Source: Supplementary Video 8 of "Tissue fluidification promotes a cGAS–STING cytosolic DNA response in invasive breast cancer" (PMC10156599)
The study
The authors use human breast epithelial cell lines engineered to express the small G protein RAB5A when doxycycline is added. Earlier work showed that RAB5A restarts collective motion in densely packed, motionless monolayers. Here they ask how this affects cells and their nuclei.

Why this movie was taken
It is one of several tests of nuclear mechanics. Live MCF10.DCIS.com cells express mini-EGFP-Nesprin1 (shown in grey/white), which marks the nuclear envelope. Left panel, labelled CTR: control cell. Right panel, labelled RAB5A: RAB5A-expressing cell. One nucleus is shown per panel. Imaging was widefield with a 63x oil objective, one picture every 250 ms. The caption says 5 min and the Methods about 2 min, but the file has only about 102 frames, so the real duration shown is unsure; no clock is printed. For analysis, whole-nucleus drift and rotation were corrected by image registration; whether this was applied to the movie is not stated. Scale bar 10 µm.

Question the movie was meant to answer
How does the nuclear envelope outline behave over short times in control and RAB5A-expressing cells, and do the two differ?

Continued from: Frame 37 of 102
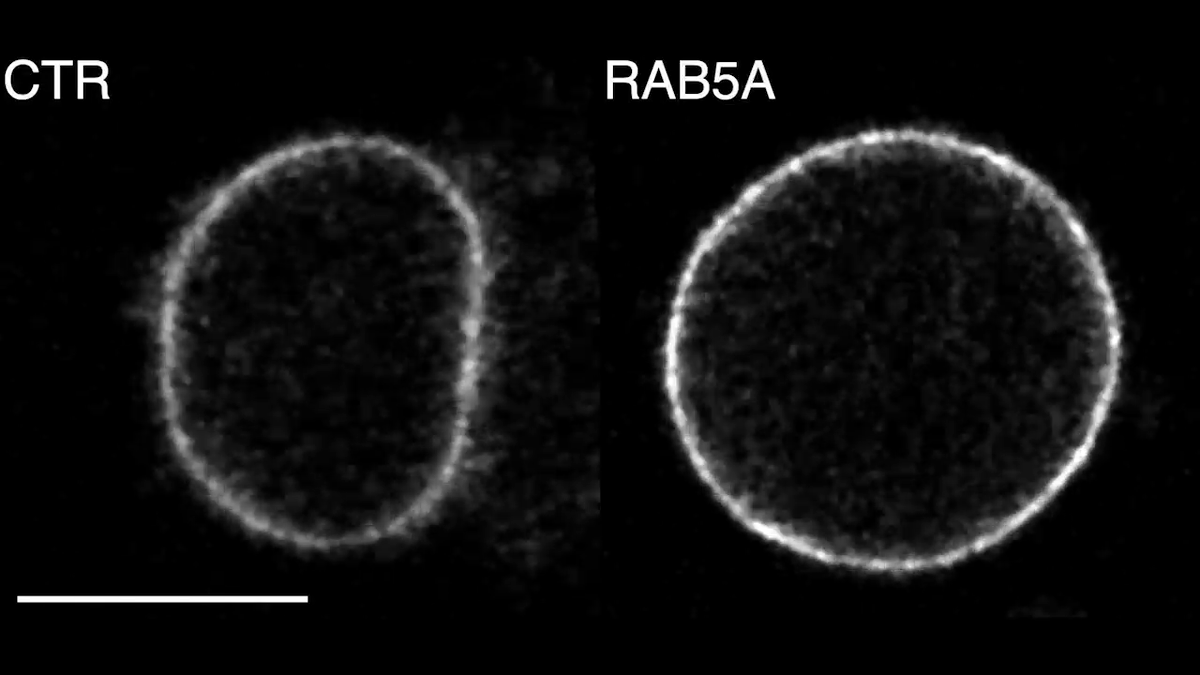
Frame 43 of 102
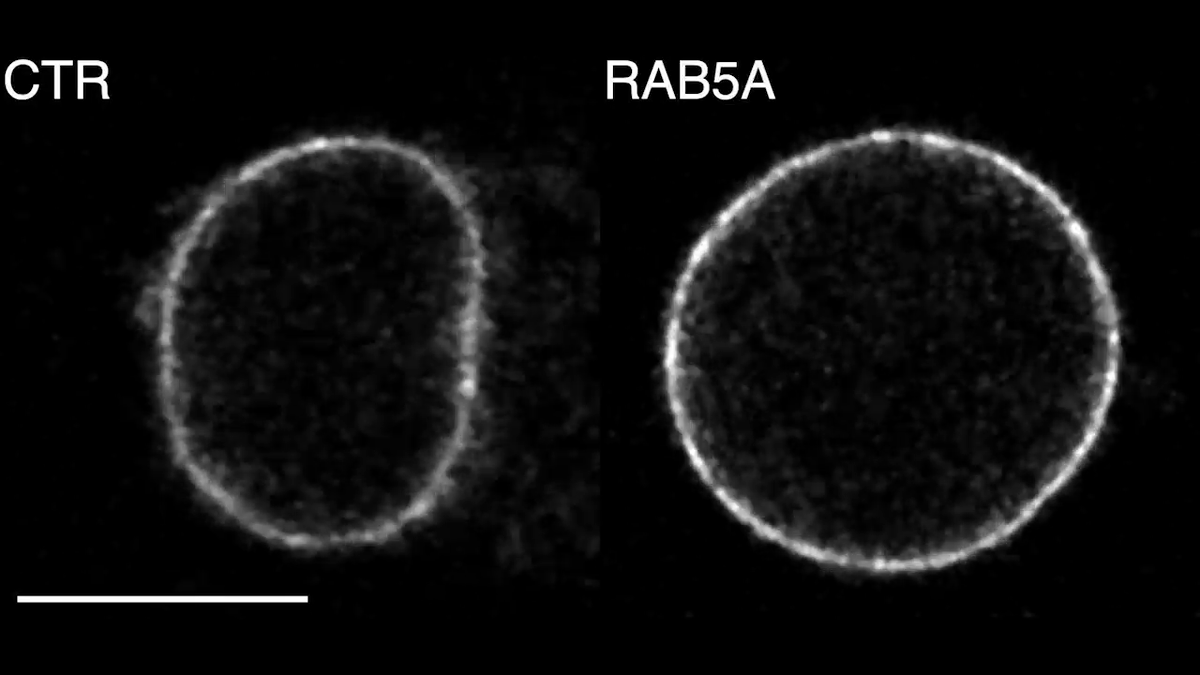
The control envelope dents again at mid-height after its quiet spell. The flattened side shifts inward by about 0.15 µm and holds a dent of about 0.2 µm for three frames, a little above its middle, then straightens by the last frame. The stretch just below moves out by up to 0.1 µm at the same time. Such opposed shifts fit slack envelope trading curvature along its length, with a push from outside still possible. The dent returns close to where the larger one deepened, which modestly supports a softer or more exposed stretch.

A bright mini-Nesprin1 spot sits about 2 µm below the dent and stands out in the last three frames at the same place on the rim. This qualifies my earlier view that no spot could be followed. Its stability makes pure noise unlikely; folded envelope, adjoining ER or a small cluster would all fit, and it outlasts the dent.

The RAB5A nucleus stays nearly round, with no shift above the noise, so its envelope is quieter.

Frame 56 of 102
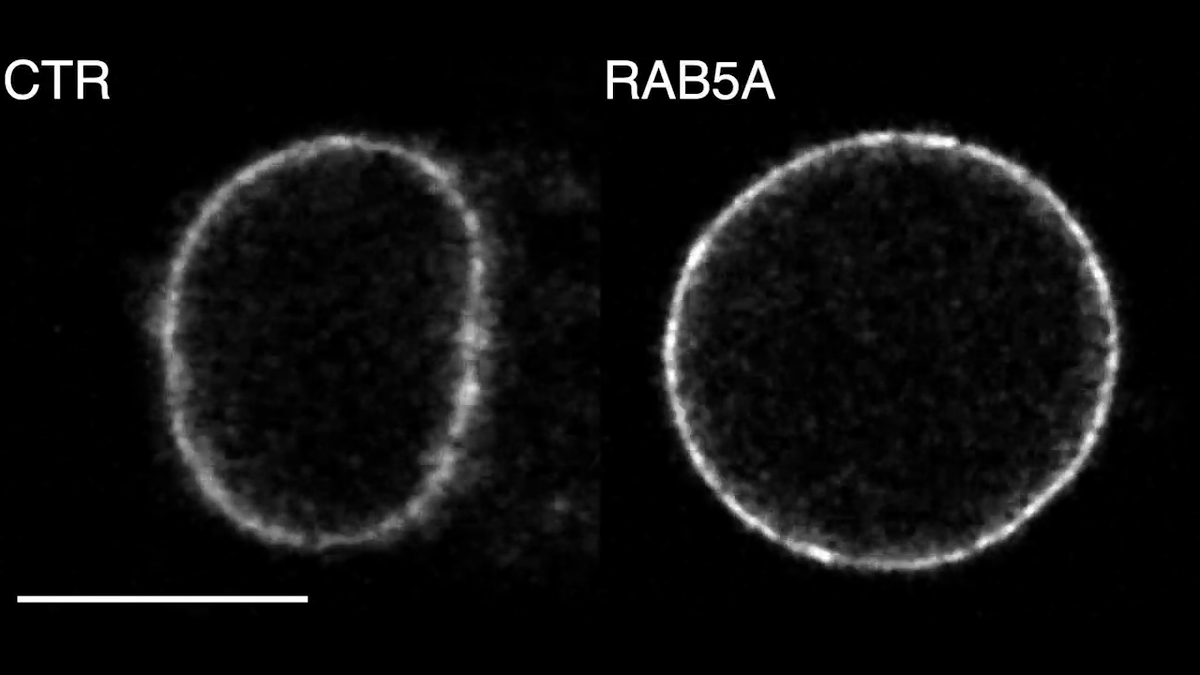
The control envelope begins to give way on its rounded side, opposite the flattened one. Three frames in, both sides dent together for a single frame, by about 0.3 µm on the flattened side and 0.2 µm on the rounded one. The flattened side recovers at once. The rounded side dents once more at 0.15–0.2 µm over the next two frames, recovers, then dips again weakly and is moving inward as the interval ends. Bending is therefore not confined to the flattened side. Simultaneous dents would fit a squeeze across the nucleus or a tilt; separate pushes are also possible.

The lower end next to the flattened side meanwhile draws in by 0.1–0.15 µm, giving a more egg-like taper while the nucleus keeps its size and long axis.

The mini-Nesprin1 spot on the flattened side varies in brightness but keeps its place on the rim. It is therefore a lasting feature, such as a small cluster, a fold or an ER contact, and it stays put while the envelope nearby moves.

The RAB5A envelope remains nearly round, with no shift above the noise, so it still shows less bending in this one nucleus.

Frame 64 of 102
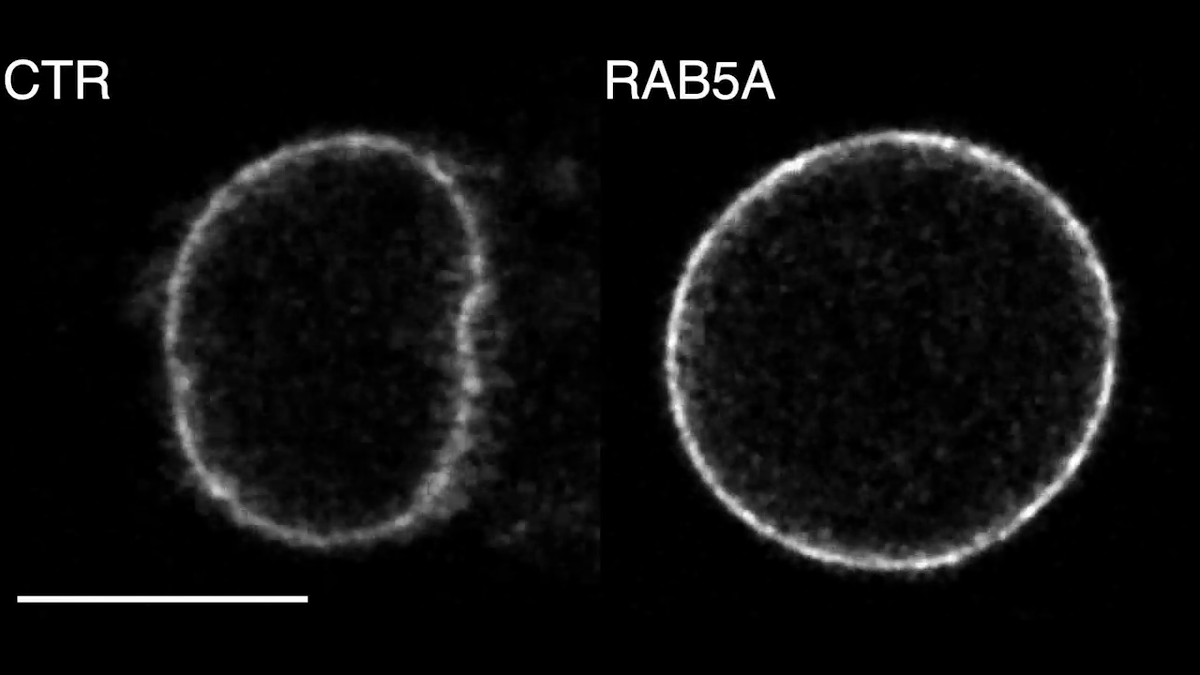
The control envelope is now pushed in on both long sides. The rounded side goes first: within two frames a notch forms just below its middle, the membrane there moving in by 0.4–0.5 µm, the sharpest bend yet seen on that side. It stays indented for the rest of the interval. The flattened side remains fairly smooth until the last three frames, then turns angular near mid-height and becomes a step almost 0.4 µm deep, still somewhat shallower than the travelling dent earlier.

With both dents present, the nucleus takes on a slight waist and its cross-section falls by about 1%. Slack membrane buckling on both sides could do this, as could a cytoskeletal belt or two separate organelle loads; the offset start argues against a single sudden squeeze. Pulling from inside by chromatin is also possible, since in HeLa cells inward dents of the envelope have been linked to condensing chromatin (PMC10338514). The rim does not change in width, so a focus shift alone is unlikely.

The RAB5A nucleus stays round, without a comparable fold, which fits a tauter envelope in this one nucleus.

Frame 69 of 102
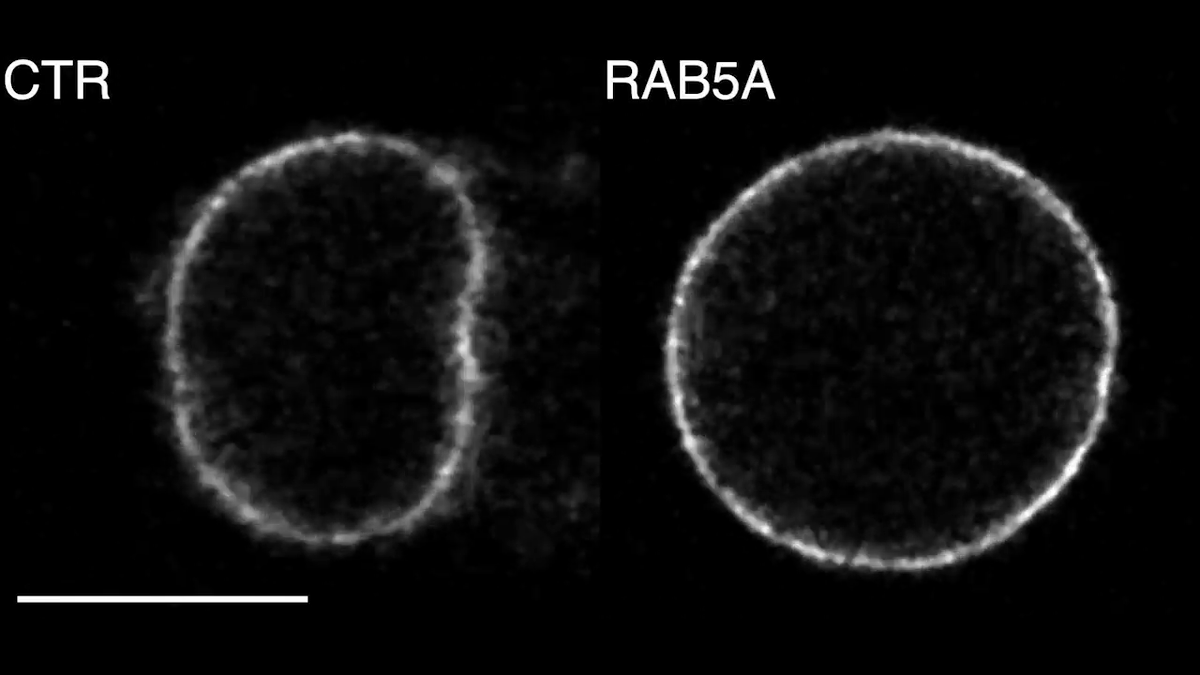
The control envelope deepens its step for one more frame, to about 0.45 µm, and then opens it by half within two frames. The relief is incomplete: the flattened side settles into a broader concavity of about 0.3 µm that holds to the end. The notch on the rounded side also shallows, from roughly 0.3 to 0.2 µm of inward displacement, without closing. The sharp part of the fold relaxes faster than the underlying indentation. Elastic resistance from the lamina and chromatin would probably smooth a fold in this way while a cytoskeletal or organelle load keeps the sides concave. Release of a brief outside push is equally possible. Because both dents ease over the same few frames, a shared load is somewhat more plausible than two unrelated ones.

The RAB5A envelope now makes its first displacement above the noise. Over the last three frames one flank, next to a faint reporter patch outside the nucleus, flattens by about 0.15 µm. It forms no fold, so this envelope still bends much less, but it is not immobile.

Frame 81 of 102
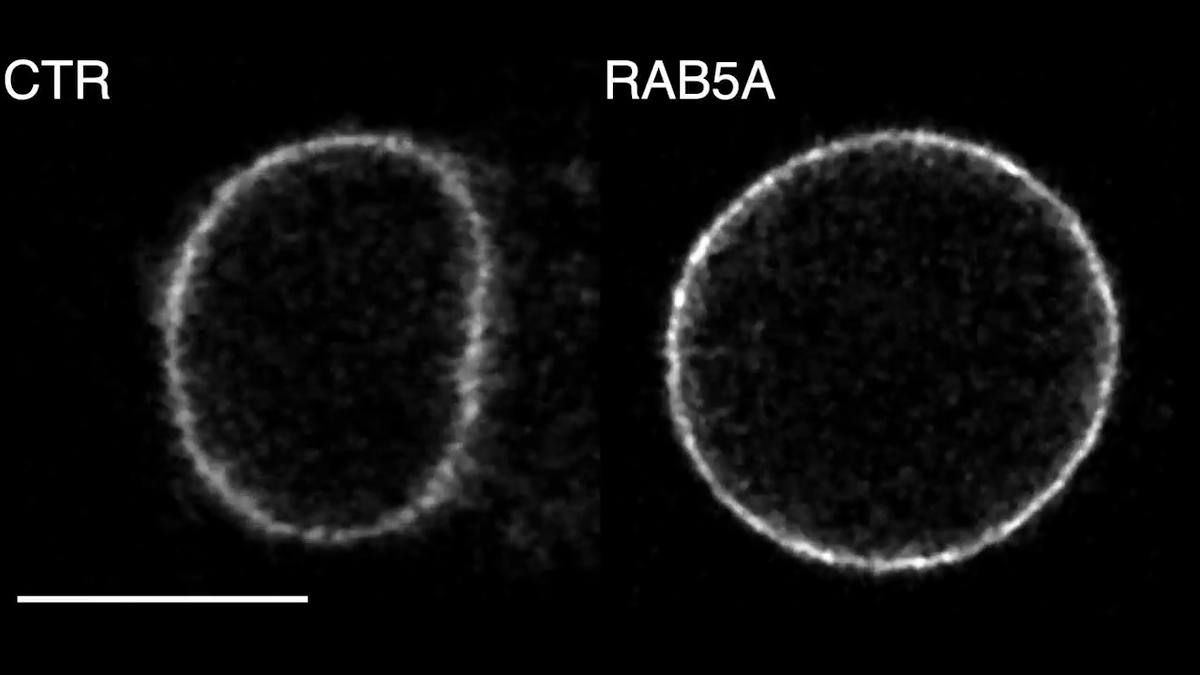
The control envelope lets both of its dents relax, but not steadily. At the start both sides briefly deepen again, to nearly 0.4 µm on the flattened side and about 0.3 µm on the rounded one. The flattened side then fills to about 0.1 µm over six frames, and the rounded side is smooth again by about the same time. The near-simultaneous recovery again suggests a shared load easing, or lamina and chromatin pushing both sides back out. A new dent of about 0.3 µm then opens on the flattened side, roughly 1 µm lower than the last, lasts two frames and closes to about 0.15 µm. The concavity therefore comes and goes, while the flattening itself persists. Such brief re-denting would fit intermittent pushes from cytoskeleton or organelles against a slack stretch.

The RAB5A envelope keeps its flattened flank, 0.1–0.17 µm inside its usual position, through most of the interval, then starts to ease. The flattening lasts longer than any single control dent but is two to three times shallower, as a stiffer envelope under a slow load might behave.

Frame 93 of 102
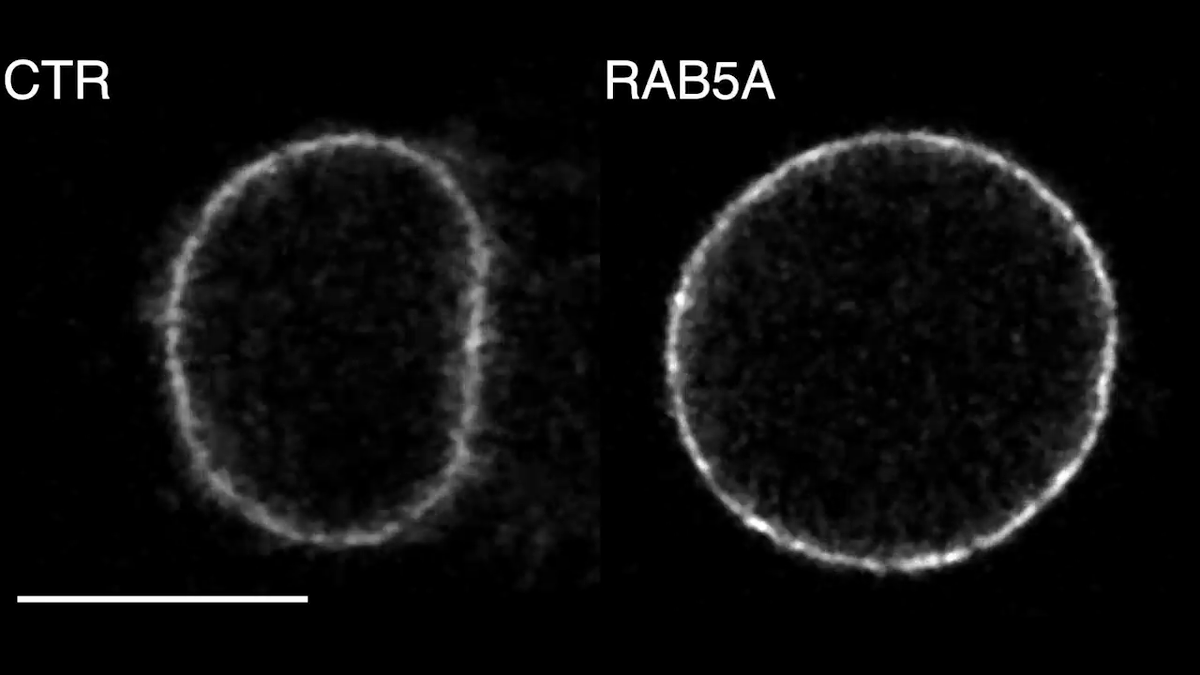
The control envelope passes through another quiet spell. Its flattened side stays nearly straight, with a concavity of about 0.1 µm, apart from one frame near the end when it dips to about 0.2 µm and recovers. The lower corner, drawn in at the start, moves back out by 0.1–0.15 µm while the upper shoulder draws in by a similar amount, so the lower end becomes blunter. These opposed shifts fit slack envelope redistributing curvature while the nucleus keeps its size, although slight rotation or tilt, or a change in cytoskeletal load, could contribute. The rounded side stays smooth. As after the first large dent, the envelope returns to a near-straight side when it is not being pushed, so the taper was a passing state and denting again looks episodic.

The RAB5A envelope relaxes its flattened flank back to its usual position about halfway through, then flattens there again by about 0.15 µm in the last two frames. The repeat at the same place, beside the faint reporter patch outside, suggests a local load or softer spot, and shows that the displacement is reversible.

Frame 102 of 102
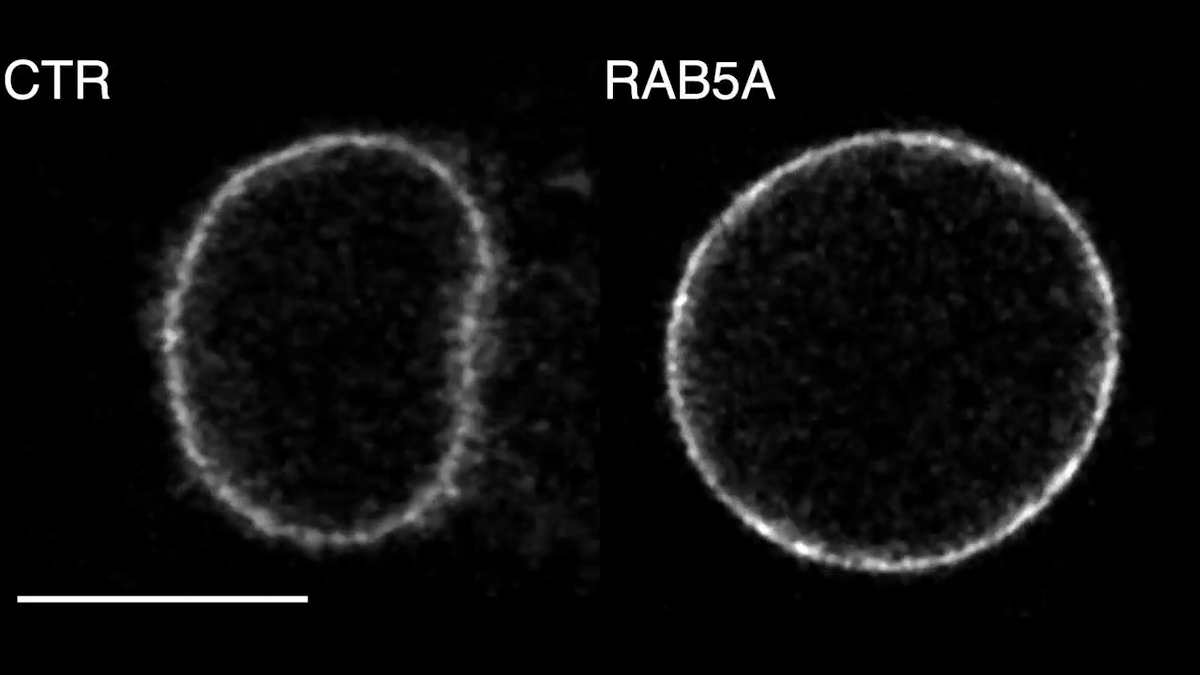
The control envelope dents on both sides once more. The rounded side moves in first, by almost 0.3 µm, slightly below the site of its earlier notch, and this dent slides farther down and smooths out by the last frame. The flattened side follows about three frames later, reaching about 0.45 µm near mid-height while the upper shoulder moves out by about 0.15 µm, and is still about 0.3 µm concave at the end. The same order, rounded side before flattened side, occurred in the earlier paired episode, which hints at a shared load or whole-nucleus squeeze, though two episodes are few.

The RAB5A flank stays flattened, reaching about 0.2 µm, and has partly recovered by the end. Across the movie, the control envelope dents repeatedly and reversibly on both long sides by up to about half a micrometre, whereas the RAB5A envelope shows only two shallow flattenings at one place. A stiffer or tauter nucleus would explain this; in breast cancer spheroids, RAB5A-expressing cells in the spreading monolayer had stiffer nuclei (PMC12442610). Different nuclear shape, cell-cycle stage or outside forces could also do so, and one nucleus each cannot decide.

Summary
The nuclear envelope holds its shape through membrane tension, the lamina and chromatin, while thermal motion and nuclear and cytoskeletal forces jostle it. Mini-Nesprin1 traces that balance. The control nucleus stays elongated (about 11 by 14 µm), but its envelope dents inward in episodes separated by quiet spells. A dent on the flattened side travels about 3.5 µm along it in frames 14–23 and reaches almost 0.5 µm at frame 21. The opposite, rounded side notches by 0.4–0.5 µm at frame 58 and stays indented while the flattened side folds, deepest at frame 65; both recover by about frame 77. A paired episode recurs in frames 94–102. Each completed dent is reversible. The RAB5A nucleus stays nearly round (about 15 µm), and only one flank flattens, by 0.15–0.2 µm, in frames 67–81 and again from frame 92. The movie spans about 25 s if every 250 ms image was kept, or minutes if it was thinned out, so no relaxation rate can be given.

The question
The movie answers this partly. In these two nuclei the behaviours differ: movement of the outline that persists between frames averages about 50 nm in the control and 20 nm in the RAB5A nucleus, and the largest dents are about 0.5 against 0.2 µm (frames 21, 58, 65 and 98 against 77 and 96). The control's dimmer, blurrier rim adds noise, but dimming and blurring the RAB5A rim to match does not produce such movement. Less movement fits a stiffer or tauter nucleus, and stiffer nuclei were measured in RAB5A-expressing cells of spreading breast cancer spheroids (PMC12442610), but this movie measures neither property. Cell-cycle stage is a serious alternative: in HeLa cells flicker falls about threefold from early G1 to late S phase and rises again in late G2 (PMC10338514). One nucleus each cannot show that RAB5A caused the difference.

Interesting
1. The first control dent travels along the flattened side instead of relaxing in place (frames 14–23), at about 0.4 µm per frame, or about 1.5 µm per second if frames are 250 ms apart. The travel is clear; a load carried past by microtubule motors is a guess. Co-imaging microtubules and organelles, with and without nocodazole, would test it.

2. Both sides of the control nucleus dent in the same periods (frames 57–70 and 94–101), the rounded side first. A squeeze from outside, chromatin pulling from inside, or chance could explain two episodes. The largest excursions are inward, as reported for HeLa nuclei in late G2 and early prophase (PMC10338514). Staging cells with a cell-cycle reporter and co-imaging chromatin and actin would separate these.

3. The RAB5A nucleus has a cross-section about 1.5 times larger and is rounder. It could be swollen, flattened by spreading, in another cell-cycle stage, or cut at another height. The size difference is clear here; its link to RAB5A is a guess. Three-dimensional volumes in many cells matched for DNA content, with an envelope tension probe, would separate these.

